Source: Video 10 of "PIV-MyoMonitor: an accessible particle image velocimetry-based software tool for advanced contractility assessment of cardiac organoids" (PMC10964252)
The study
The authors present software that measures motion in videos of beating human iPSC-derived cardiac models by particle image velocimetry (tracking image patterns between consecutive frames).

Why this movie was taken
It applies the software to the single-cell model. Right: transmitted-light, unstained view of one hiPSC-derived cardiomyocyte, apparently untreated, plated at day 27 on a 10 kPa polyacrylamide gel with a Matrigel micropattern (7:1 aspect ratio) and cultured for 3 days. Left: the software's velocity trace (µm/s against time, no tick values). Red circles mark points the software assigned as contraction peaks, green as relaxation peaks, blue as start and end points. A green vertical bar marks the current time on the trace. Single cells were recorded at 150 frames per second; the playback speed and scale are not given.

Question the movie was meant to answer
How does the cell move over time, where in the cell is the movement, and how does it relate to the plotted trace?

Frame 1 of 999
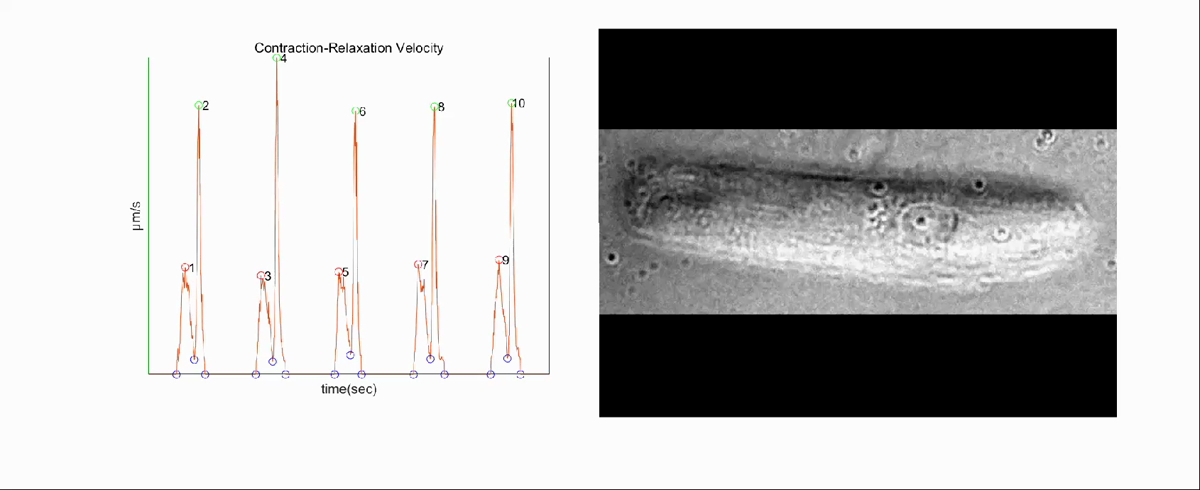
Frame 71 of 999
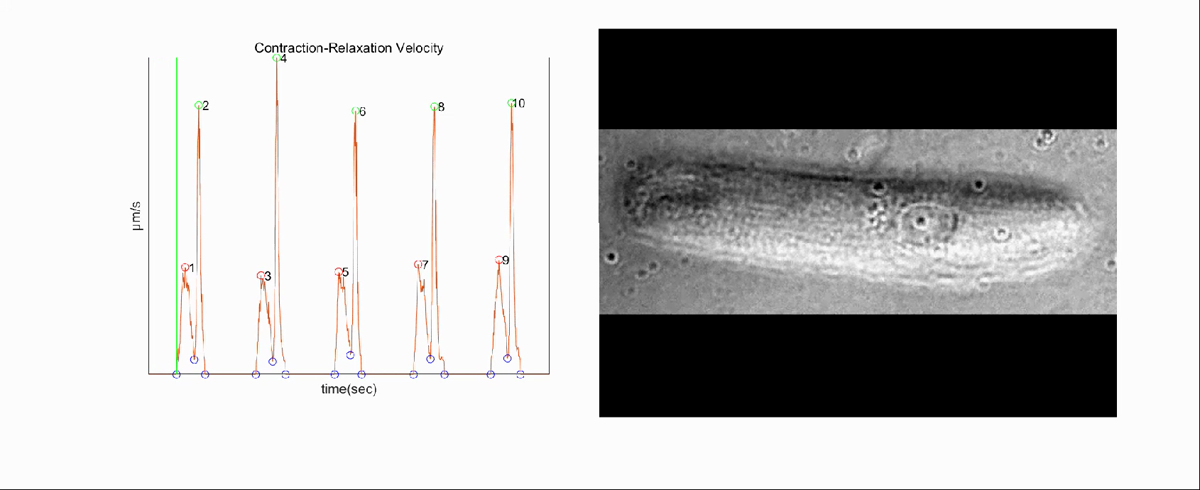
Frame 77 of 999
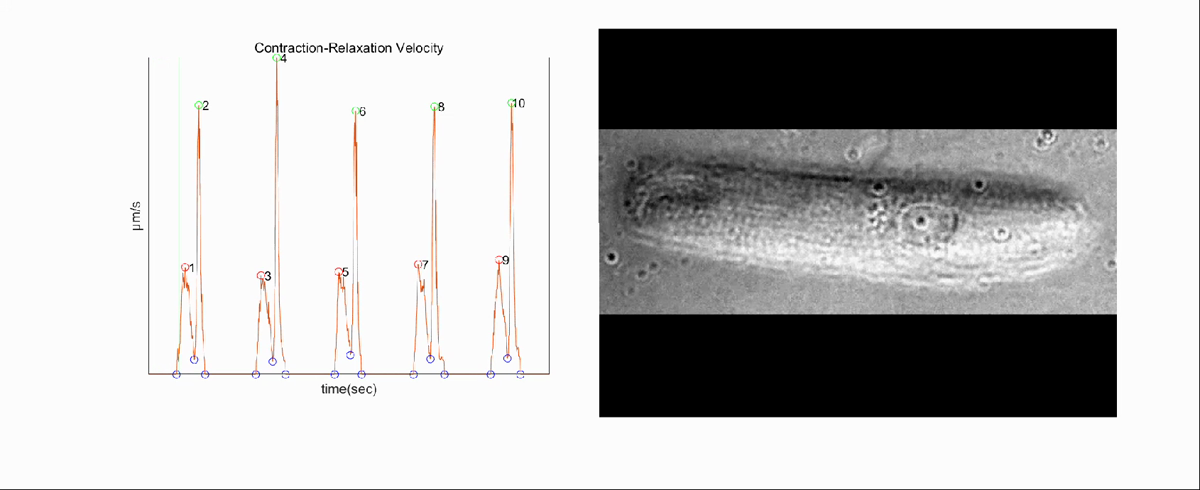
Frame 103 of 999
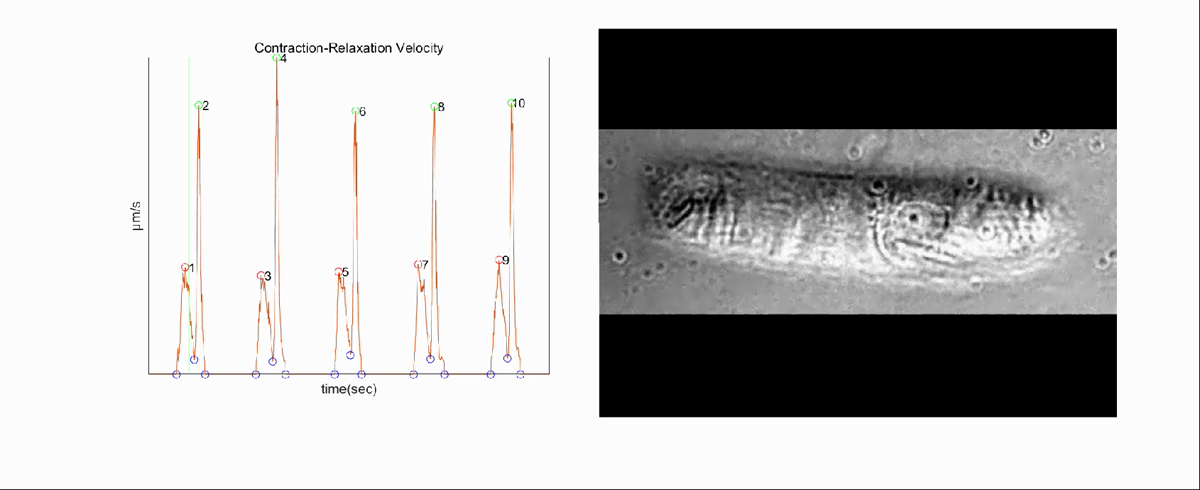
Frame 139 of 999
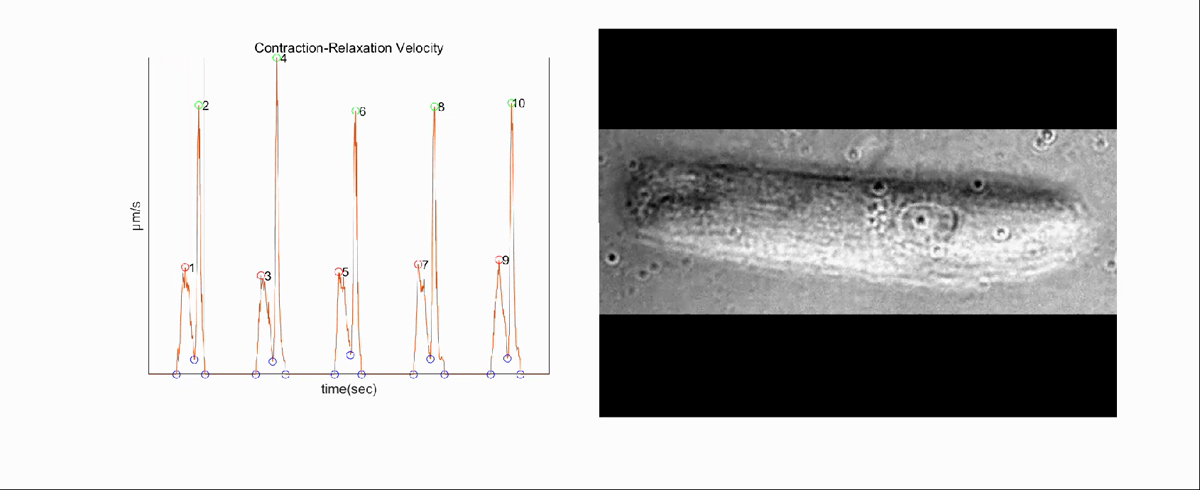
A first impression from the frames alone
Nucleus moves almost as a rigid block, and shortening is concentrated in the cytoplasm between it and the granules. Seen: from rest to full contraction the granules barely move, while the nucleolus and the dark rim on the nucleus's tip-facing side move inward by about the same amount, so the nucleus shortens little. By-eye positions in the close-ups suggest that the granule-to-nucleolus stretch shortens by roughly a fifth, against about an eighth for the cell as a whole and for the stretch from nucleolus to round body. Frame 314 looks the same. The notes describe displacement adding up outward, which implies roughly uniform strain; these positions suggest a rigid inclusion with a strain hot spot on one side. Inference: sarcomeres beside the nucleus may over-shorten, either because they work against softer, organelle-rich cytoplasm or because force is carried around the nucleus. The hot spot is also the stretch that leads in shortening and release, so the timing lead and the strain excess may share a cause. The distances are short, so errors of a few per cent are likely.

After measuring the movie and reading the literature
Nucleus shortens half as much as its cell
In all five beats of the one human heart muscle cell filmed, the nucleus shortened only about half as much as the cell as a whole, and the proposed hot spot of extra shortening on one side of it could not be told apart from ordinary variation along the cell.

A heart muscle cell must shorten around a nucleus that holds no sarcomeres. The first reader saw the nucleus of this hiPSC cardiomyocyte move almost as a block and proposed a hot spot of shortening between it and a granule cluster. The first part is largely right, the second is not. All of this is one cell, five beats; no other movie opened could test it.

Landmarks were tracked with several template sizes and two reference schemes. In 5 of 5 beats the nucleus shortens about half as much as the cell: 5.6% rim to rim against 12.3%. It is damped, not fully rigid. A resting image squeezed uniformly by 13% is read back as 12.5-13.2% in every segment, so general tracking bias does not explain this, though that control contains no wrinkles. Beside the nucleus, at y=186, 200 and 264, strain is near the average for those rows.

The granule-to-nucleolus stretch shortens 12.0%, equal to the cell and not a fifth. Taken without nucleus, the cytoplasm shortens 16.7% on the granule side and 18.4% on the tip side. I first read this as excess at both poles. The decisive comparison weakens that: 10 of 39 overlapping 24-px windows away from the nucleus reach 16.7%, and 7 of 39 reach 18.4%. Ordinary variation is enough. Also against a unique nuclear effect, 4 of 39 such windows, and 1 of 32 longer ones, are as low as the nucleus, mostly in a wrinkled, scattered region.

The granule side does shorten and release about 50 ms early. At frame 83 granules and nucleolus already move towards each other in 5 of 5 beats, with template correlation at least 0.95, before the clear wrinkles of frame 91. The leading side is not the side with most strain, so the proposed shared cause is unlikely. What causes the lead is untested.

Seen: low nuclear strain and the early granule side. Inferred: a stiffer, non-contractile nucleus. Depth may contribute, because surface beads move less than a body in the cell, and neither depth, sarcomere length nor stiffness can be measured here.

The source paper's text, Figures 1-4 and Table1.DOCX give velocities and whole-field parameters, and say motion is greatest at the cell edge; none reports nuclear strain. Nuclear strain dampening is already measured in adult rat cells, 11.4% sarcomere against 6.6% nuclear (PMC12611788). This is a label-free single example in an immature human cell.

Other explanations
1. Ordinary regional variation explains the pole values. For: 10 of 39 non-nuclear 24-px windows shorten as much as the granule-side strip and 7 of 39 as much as the tip-side strip. About 70% for the pole excess. For low nuclear strain about 10%: 1 of 32 and 4 of 39 windows are as low, but with large scatter.
2. Depth or shear: the nucleus may lie in a plane that moves less. For: an edge bead at x about 985 moves about 10 px, the round body at x=1002 about 19 px. Against: flanking rows in the same columns do not show the drop. Depth itself was not measurable. About 10% as main cause.
3. Tracking bias. Against: synthetic control, agreement of variants for the nucleus. For: peak correlations of 0.6-0.65 and one granule mis-track. The control does not reproduce wrinkles. About 5% for the nucleus, about 30% for the granule-side value.
4. One-sided over-shortening between granules and nucleus (reader). Against, 5 of 5 beats: the stretch averages 12.0%, and the tip side is at least as high. About 5%.
5. Timing lead and strain excess share a cause (reader). Against: the leading side is not the side with most strain, and the excess itself is not distinguishable. The lead is seen in 5 of 5 beats; its cause (early local activation, local mechanics) is untested. About 5%.

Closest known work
Nearest: PMC12611788 (passages opened), Microtubule forces drive nuclear damage in LMNA cardiomyopathy. In paced adult rat cardiomyocytes (20 cells, Fig 1), sarcomeres near the nucleus compress 11.4% and nuclear length falls 6.6% (ratio about 0.58), called nuclear strain dampening. Same: damped nuclear shortening of similar size (here 5.6/12.3, about 0.45). Different: adult, labelled, electrically stimulated cells and sarcomere-based strain, versus one unlabelled spontaneously beating micropatterned hiPSC cardiomyocyte with landmark-based strain; they also see nuclear widening, which I could not judge. Left as new: only the cell type and label-free setting, n=1, and an unexplained early shortening on the granule side. PMC11212868 is the preprint (not opened). PMC10487505 (review) and PMC9013801 (sarcomere-length variability within guinea-pig cardiomyocytes) appeared in searches and were not opened.

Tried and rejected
One-sided hot spot: rejected. Two-sided pole excess caused by the nucleus, which I first favoured: weakened after comparing with 39 and 32 non-nuclear windows. Lead produced only by wrinkles: weakened, because opposite motion of granules and nucleolus is already present at frame 83 with correlation 0.95 or better. Nuclear width: top rim moved -1.8 px and a lower rim point -2.7 px, while another lower point jumped to a neighbouring feature, so widening was not shown. Monolayer flow failed. Row 248 rejected as noisy.

